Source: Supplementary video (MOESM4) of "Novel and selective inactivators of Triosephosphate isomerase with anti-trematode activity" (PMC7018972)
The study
The authors screen small molecules against triosephosphate isomerase, a glycolytic enzyme of the liver fluke Fasciola hepatica, and test what selected compounds do to living flukes and to the blood fluke Schistosoma mansoni in culture.

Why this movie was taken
It belongs to the tests on newly excysted juveniles (NEJ) of F. hepatica, excysted in vitro from metacercariae and kept in modified Basch's medium at 37 °C, 5% CO2. The file is labelled compound 187, 5 µM, 12 h, NEJ; 12 h is presumably the time in compound, not the length of the movie. A separate file shows a 12 h control; control groups received 0.5% DMSO. Single-panel, unstained light microscopy, with no fluorescent marker; the colours are not reporters. The related figure gives 40×. Wells were recorded for a minute to assess motility, but the frame interval of this file is not stated, and there is no scale bar or printed clock.

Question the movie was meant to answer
What are the motility and appearance of a juvenile fluke after incubation with compound 187?

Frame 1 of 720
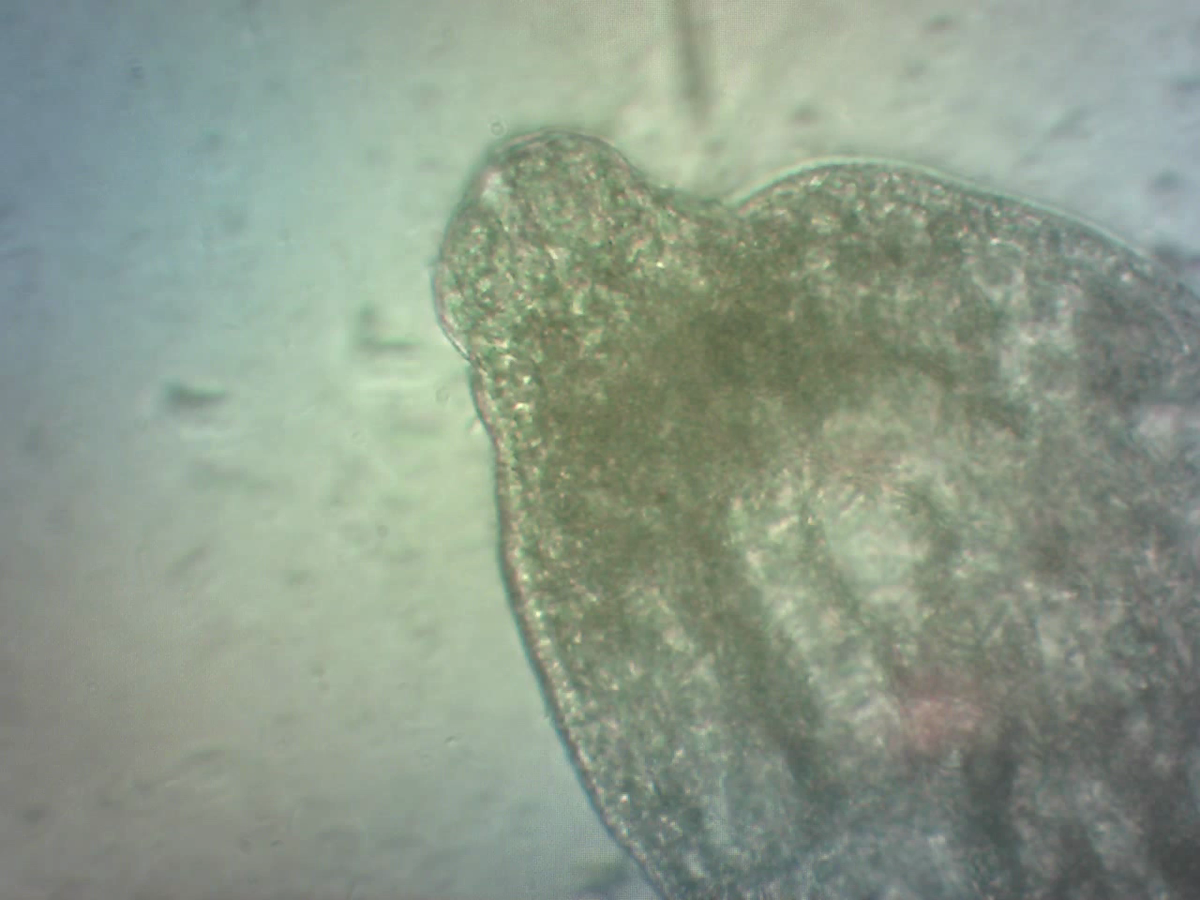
The animal is a juvenile liver fluke, a flatworm without a body cavity that moves by muscle alone. Its skin, the tegument, is a living syncytium that takes up nutrients and controls ion balance. Beneath it, circular, longitudinal and diagonal muscle fibres squeeze against the packed parenchyma, so the body lengthens, shortens and bends, while an oral and a ventral sucker give grip. In the host, this is how a juvenile burrows through the gut wall. Contraction and tegumental ion pumping both consume ATP, partly from glycogen and glucose through glycolysis. Triosephosphate isomerase feeds that pathway by converting dihydroxyacetone phosphate to glyceraldehyde-3-phosphate, so the test asks whether a compound from the screen against this enzyme leaves the fluke able to move and keep its surface intact.

After what is presumably 12 h in compound 187, the fluke holds a blunt lobe, probably the oral cone, set off by a notch from a broad body, a shape that local muscle contraction could produce. No sucker ring can be made out on the lobe, so this identification is tentative. The tegument forms a continuous border in the visible part, without obvious large blebs or tears. The interior is dense and granular; the paler rounded region may be the ventral sucker or gut. One frame cannot distinguish a held contraction from paralysis or a passing pose.

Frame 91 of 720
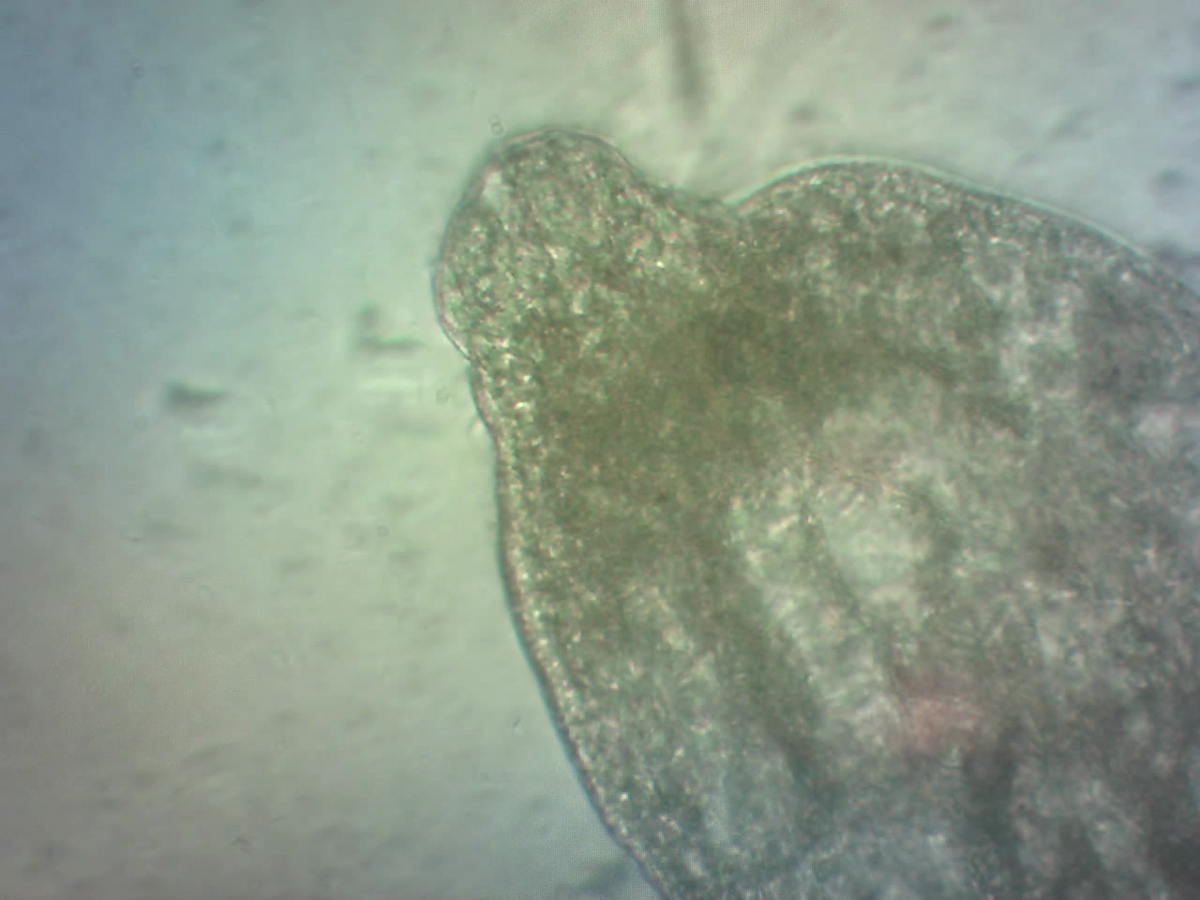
The fluke makes no stroke over this first eighth of the recording, but its flank is not perfectly still. The presumed oral cone, the notch and the paler region inside hold their places. On the flank opposite the notch, however, the body wall begins to creep: it draws in slightly just behind the cone and bulges out slightly about one cone's width farther back, each by roughly 1% of the cone's width. A wave of contraction would displace the whole outline and the parenchyma with it, so this is a small, local change of shape and not locomotion. Fine particles in the medium keep drifting.

The stillness is abnormal for a juvenile: in the study's 12 h control file the fluke repeatedly extends and retracts its front end by about a body width. The muscle here may be locked in contraction, relaxed and unable to respond, or dead; ATP shortage is one possible cause. The creep could be weak residual muscle tone, slack tissue settling or a local shift of fluid. The visible tegument remains continuous.

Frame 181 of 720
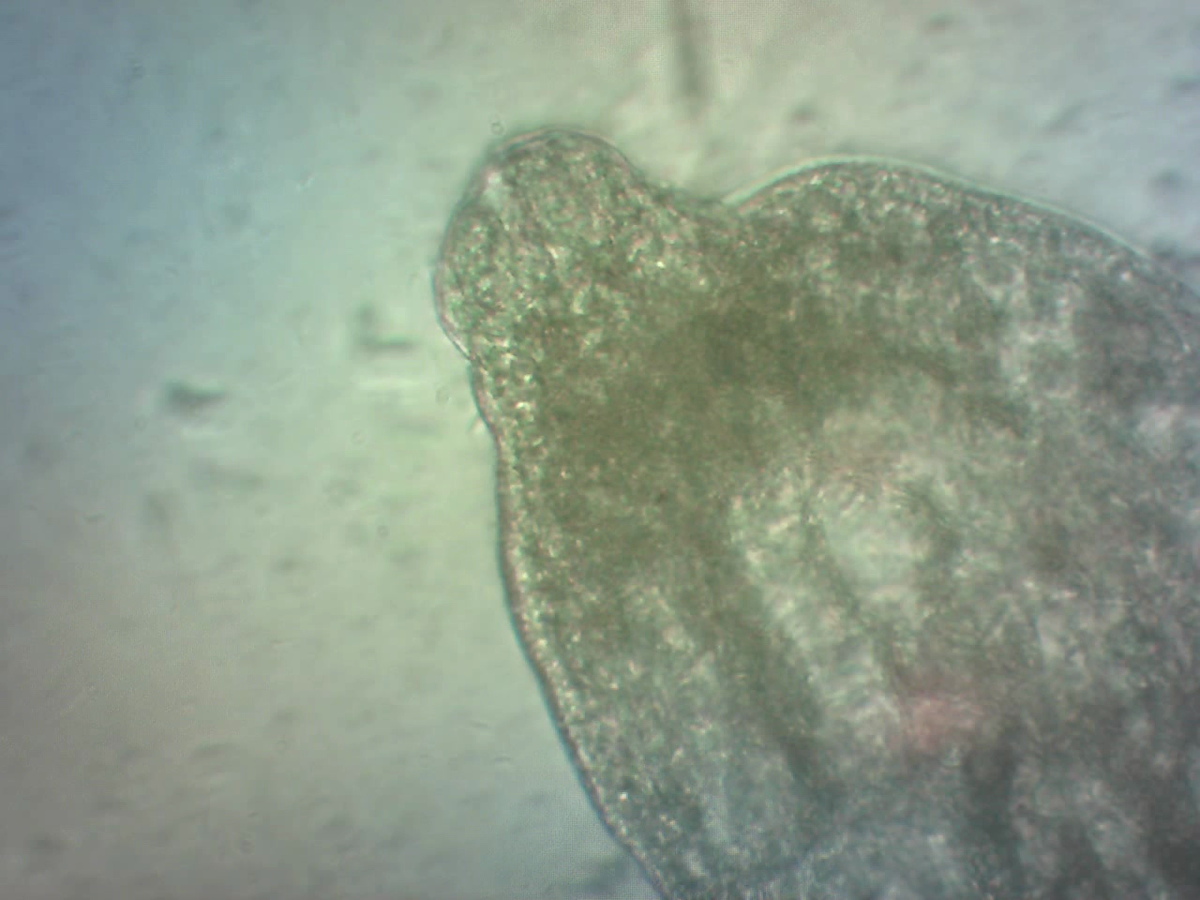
The fluke produces no stroke through the first quarter of the recording, while the slow creep of its flank continues. The presumed oral cone neither extends nor retracts, the notch neither deepens nor opens, and the paler region inside, whether sucker or gut, does not squeeze or widen. Opposite the notch, the body wall draws in a little further behind the cone and bulges further out behind that, now by nearly 2% of the cone's width at the bulge. Most of the bulge forms smoothly in this first quarter and does not reverse, unlike a contraction cycle. The surface there moves out more than the granular tissue just beneath it, so the outer layer widens locally.

If the file spans the full one-minute motility test, this is roughly 15 s without a stroke, which makes a brief pause less likely but does not exclude it. The local widening could reflect fluid moving under the tegument or tissue relaxing. The body as a whole does not swell or collapse during the recording, although swelling before it began cannot be judged. Muscle or nerve failure before surface failure fits, but a recently dead fluke could look the same.

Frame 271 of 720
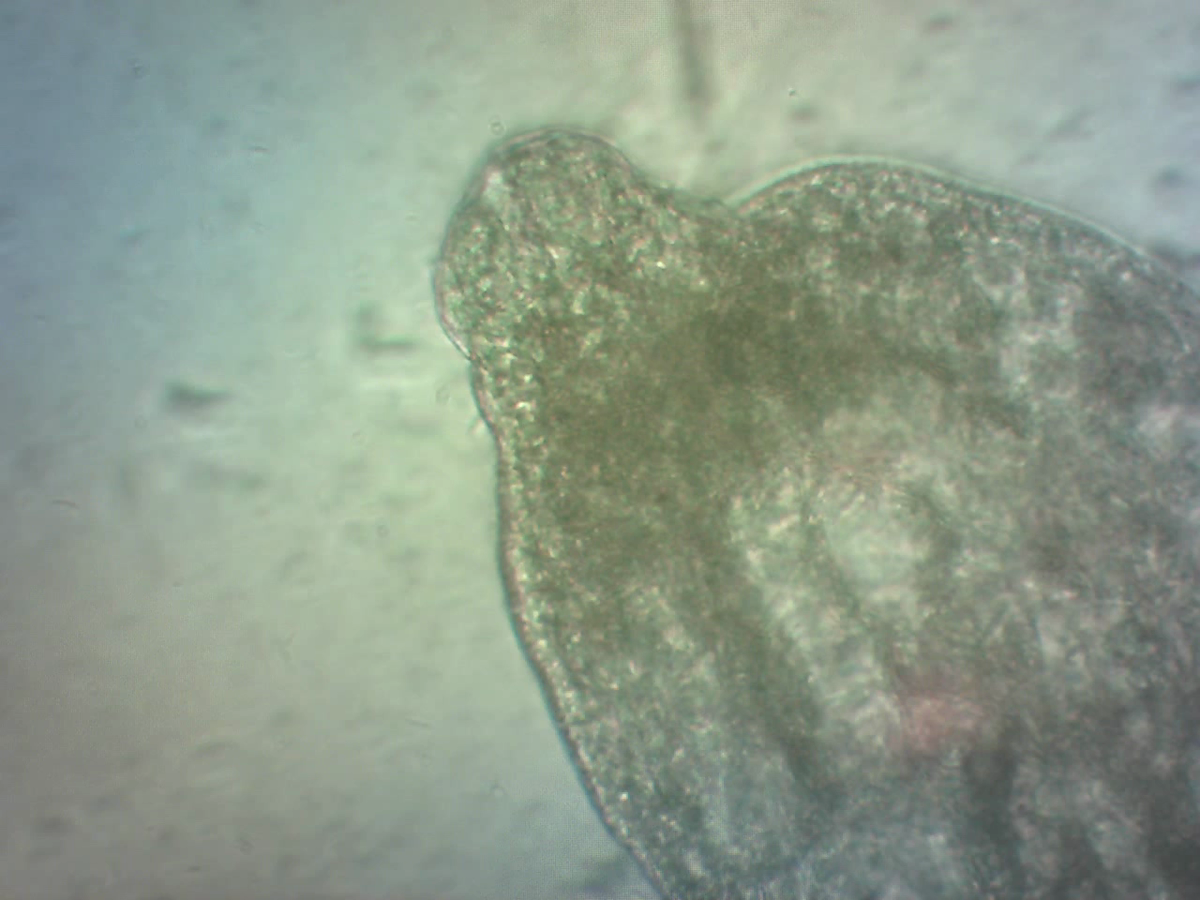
The fluke still produces no recognisable stroke, now for more than a third of the recording. The presumed oral cone stays at the same extension and the paler sucker or gut region keeps its width. On the flank opposite the notch, the creep slows but keeps its direction: the wall behind the cone draws in a little more, with the granular tissue beneath it following, and the bulge farther back grows only slightly. A one-way change that slows as it goes suggests passive relaxation or fluid settling more than a contraction, though weak muscle tone is not excluded, so it is not good evidence of life.

Around the animal, fine, thin particles change place from moment to moment while most larger debris stays put. They are probably moved by Brownian motion or slow flow, though some could be motile bacteria; the images cannot settle which. The medium in the control file looks much clearer, so the particles could also be compound that came out of solution or material shed by this fluke. If bacteria were present, they would be another possible stress besides the compound. The tegument still shows no obvious blebs or tears.

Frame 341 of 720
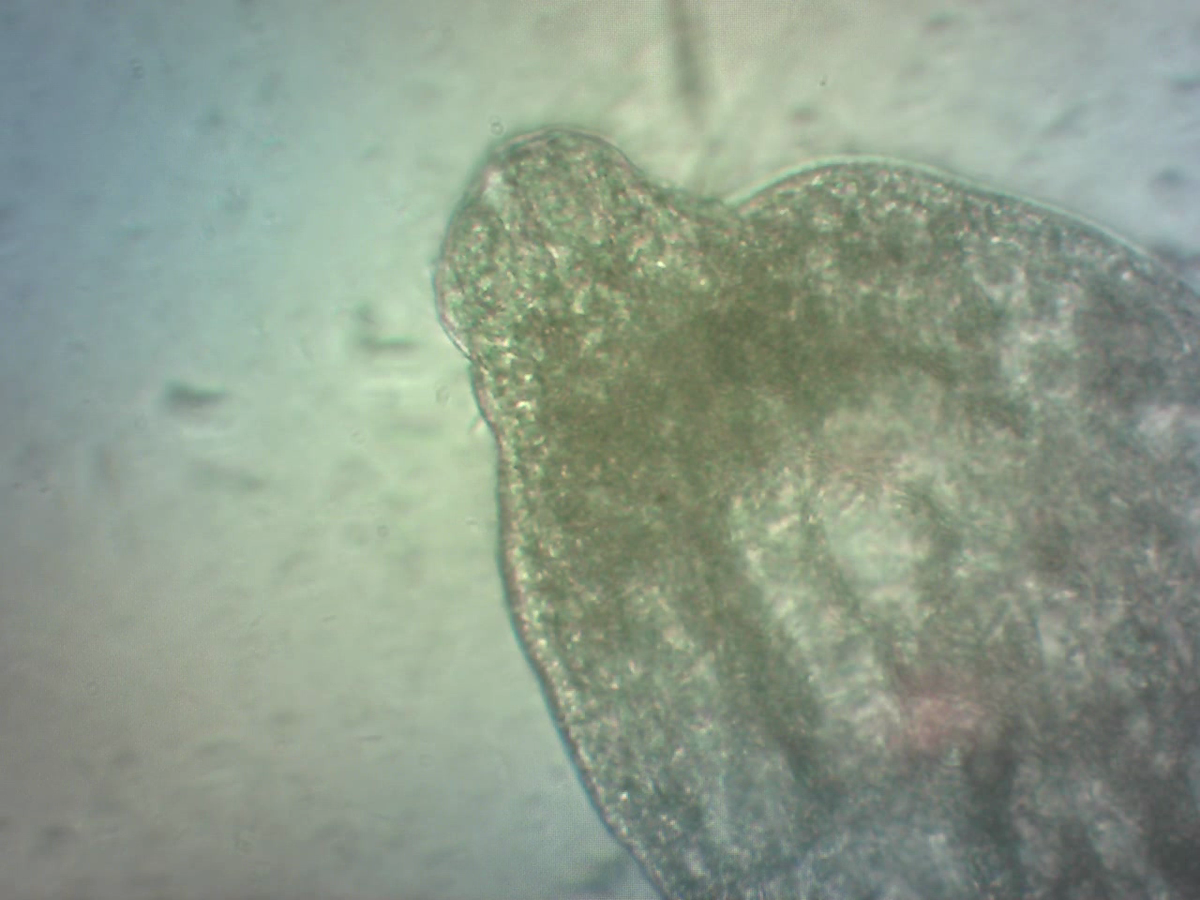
The fluke remains without a stroke to nearly the midpoint of the recording. The presumed oral cone and notch hold their outline, and the granular parenchyma and paler sucker or gut region keep their positions. On the opposite flank the outward bulge has stopped growing and stays where it is, while the wall just behind the cone still draws in very slightly. The change has therefore persisted without becoming a contraction cycle, as expected of slow tissue settling or fluid redistribution.

The lack of internal displacement matters because gut and sucker muscles can work while the body wall rests. In other work, live newly excysted juveniles sometimes lie still with only gut movements visible (PMC13722327). Neither region shows a visible squeeze here, which points to a loss of activity wider than locomotion, although small or out-of-focus movements would be missed. Energy failure in muscle, blocked nerve signalling or death would each fit. The tegument still has no obvious blebs or tears.

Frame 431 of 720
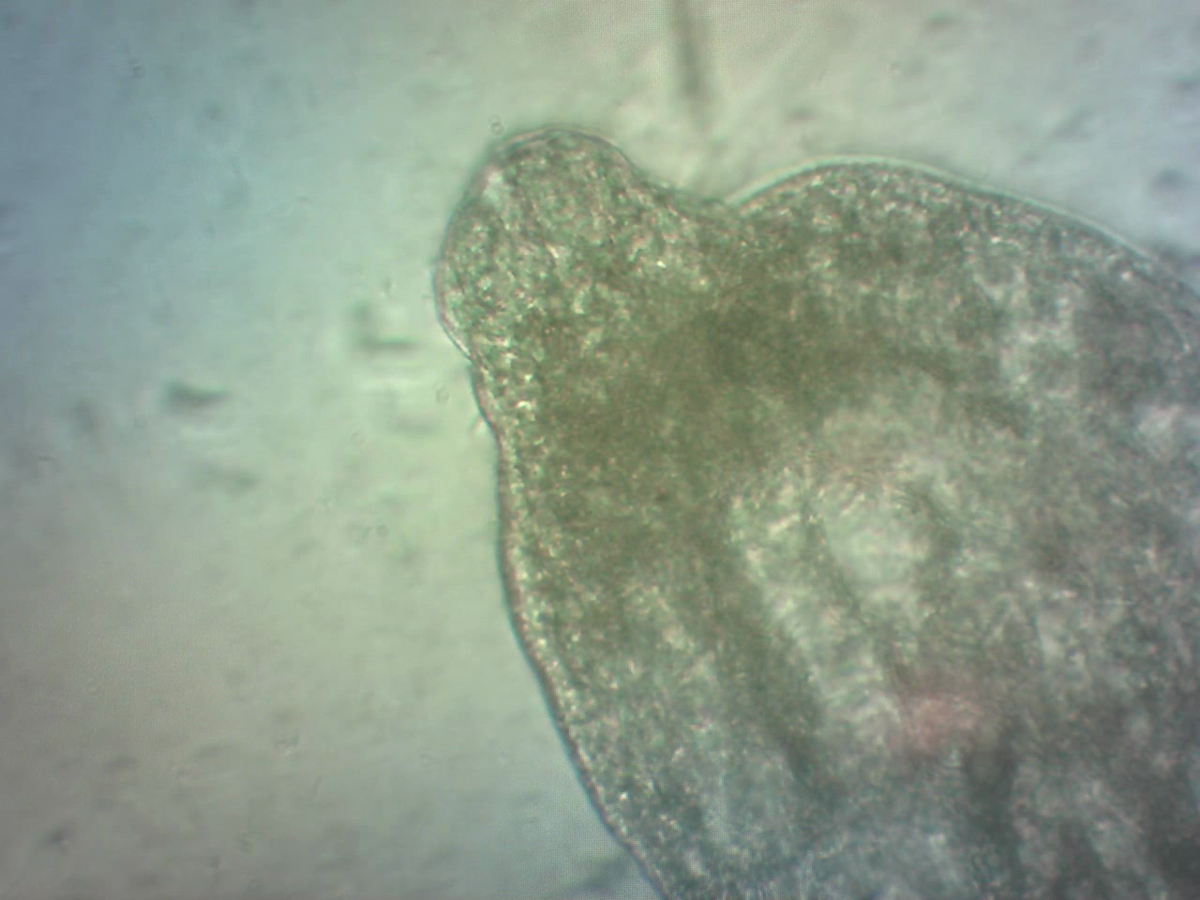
The fluke still makes no visible stroke over this interval, about 60% of the way through the recording, or some 36 s if the file spans the full one-minute test. The presumed oral cone, the notch and the paler sucker or gut region hold their places, and the altered flank now keeps its new outline, drawn in behind the cone and bulged farther back. The tegument stays unbroken where it is in focus.

Holding a notched shape this long does not require a working energy supply. When muscle runs out of ATP, myosin stays bound to actin and the fibres stiffen in rigor, so a fluke could keep its last contraction passively. Sustained contraction in living muscle, or slack muscle in a body shaped by its packed tissue, would look the same. A touch or a wash into fresh medium could help separate paralysis from death. Fine particles near the flank keep changing place, with no sign that the fluke drives them.

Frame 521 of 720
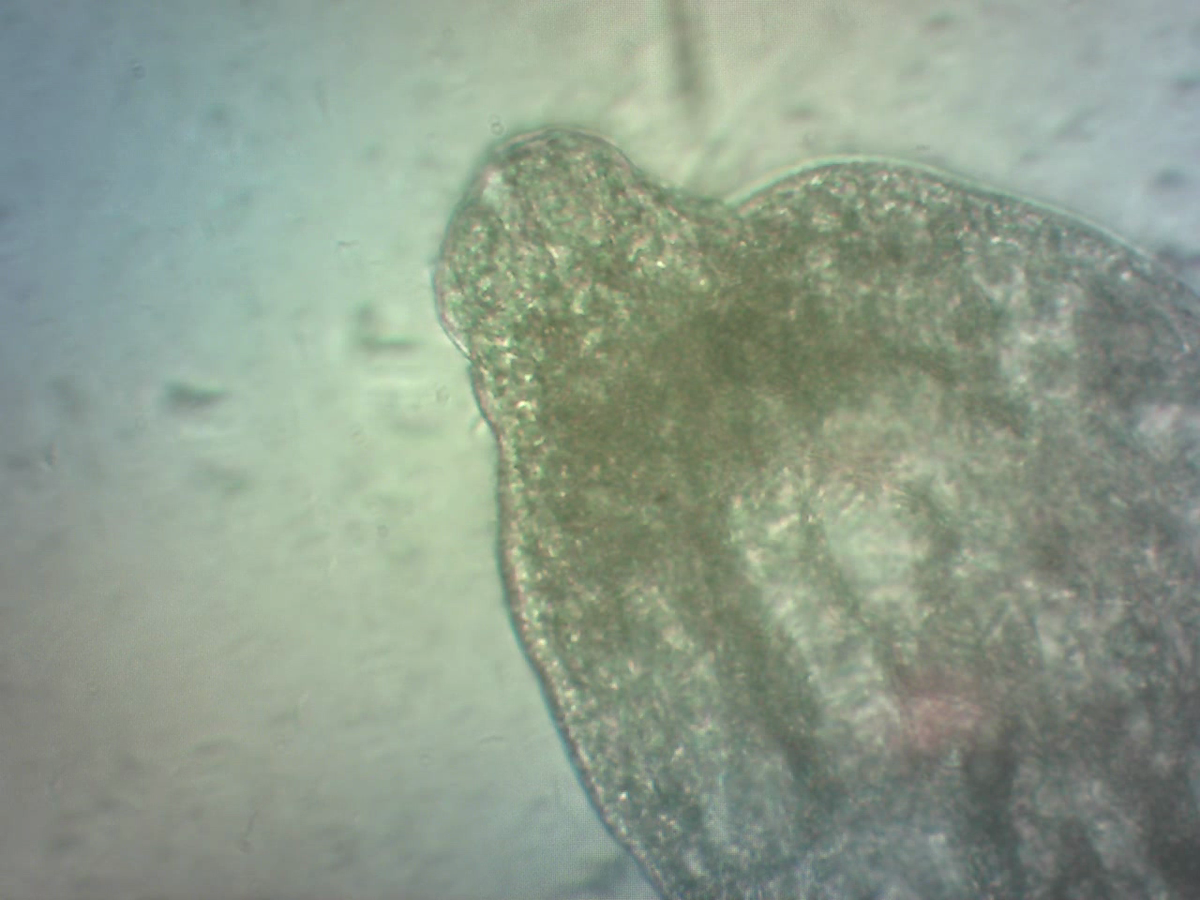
The fluke stays immobile to about 72% of the recording. The presumed oral cone, the notch and the paler sucker or gut region keep their positions, the flank keeps its slightly altered outline, and the tegument remains continuous. The clearest change is among fine particles in the medium, some well away from the animal, so the fluke is not driving it.

If compound 187 does block triosephosphate isomerase inside the fluke, dihydroxyacetone phosphate would build up, and only about half of each glucose's carbon could continue down glycolysis. That half would only repay the ATP spent at the start, which is why the enzyme is required for a net ATP yield from anaerobic glucose metabolism (PMC9890696). In other systems, loss of the enzyme also lets toxic methylglyoxal accumulate and damage proteins (PMC11547674). Either could silence muscle or nerve before the surface breaks down. This movie measures neither enzyme activity nor ATP, so an unrelated toxic effect fits equally well. The 12 h control juvenile moves vigorously, so culture alone need not stop a fluke, but one animal per condition cannot prove that the compound did.

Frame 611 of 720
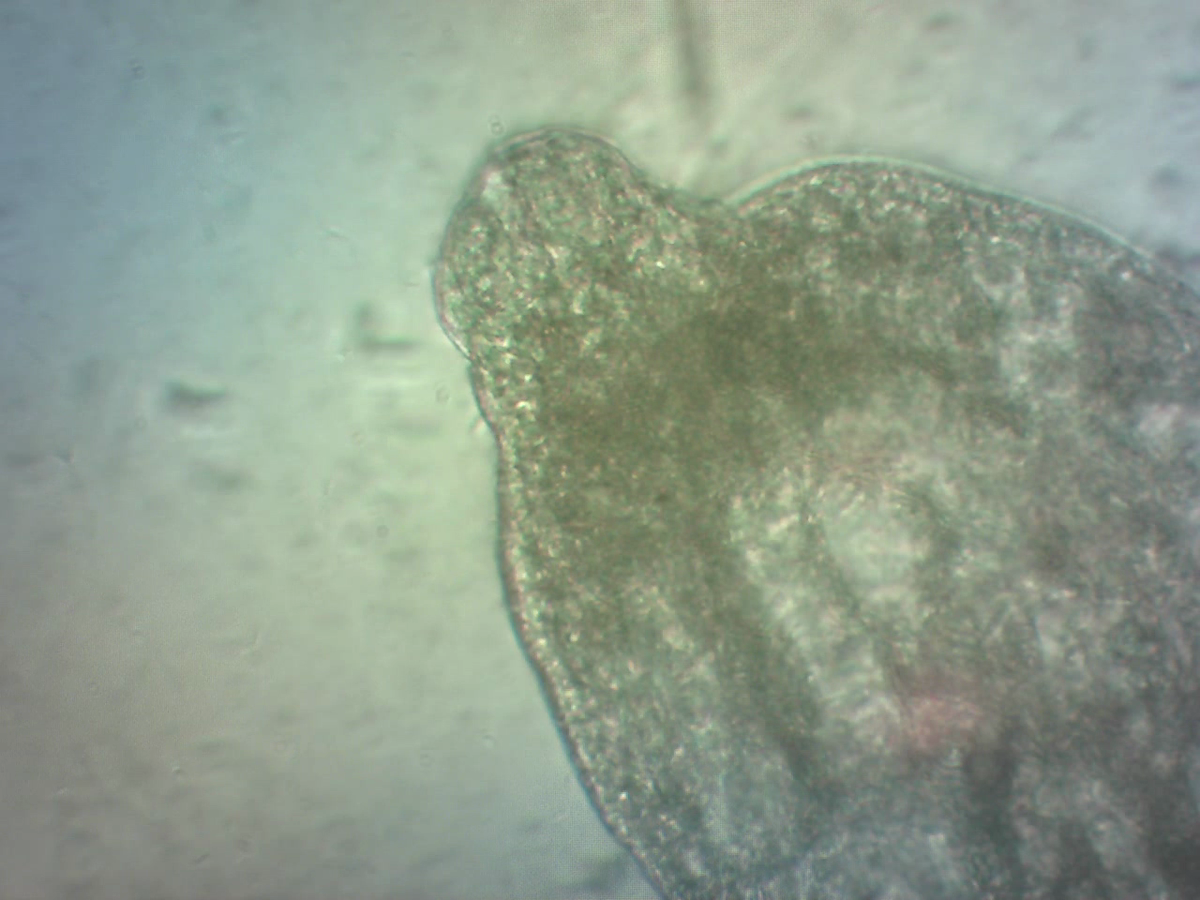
The fluke remains immobile to about 85% of the recording. The presumed oral cone, the notch and the paler sucker or gut region do not shift, and the visible tegument stays continuous. Only fine particles change place, including near the animal, without a repeated pattern that would suggest the fluke is moving the medium.

A flatworm can have silent muscle while other cells still work. Its flame cells, for example, beat tufts of cilia at the blind ends of the excretory tubules, and in live flatworms light microscopy can show that rapid beating (PMC3055865). In principle the flicker could outlast muscle activity. No flame-cell beating can be made out here, but the body is too dense and the recording rate too uncertain to take that as evidence of death. The movie therefore supports absent visible motility with the gross surface preserved, and leaves viability open.

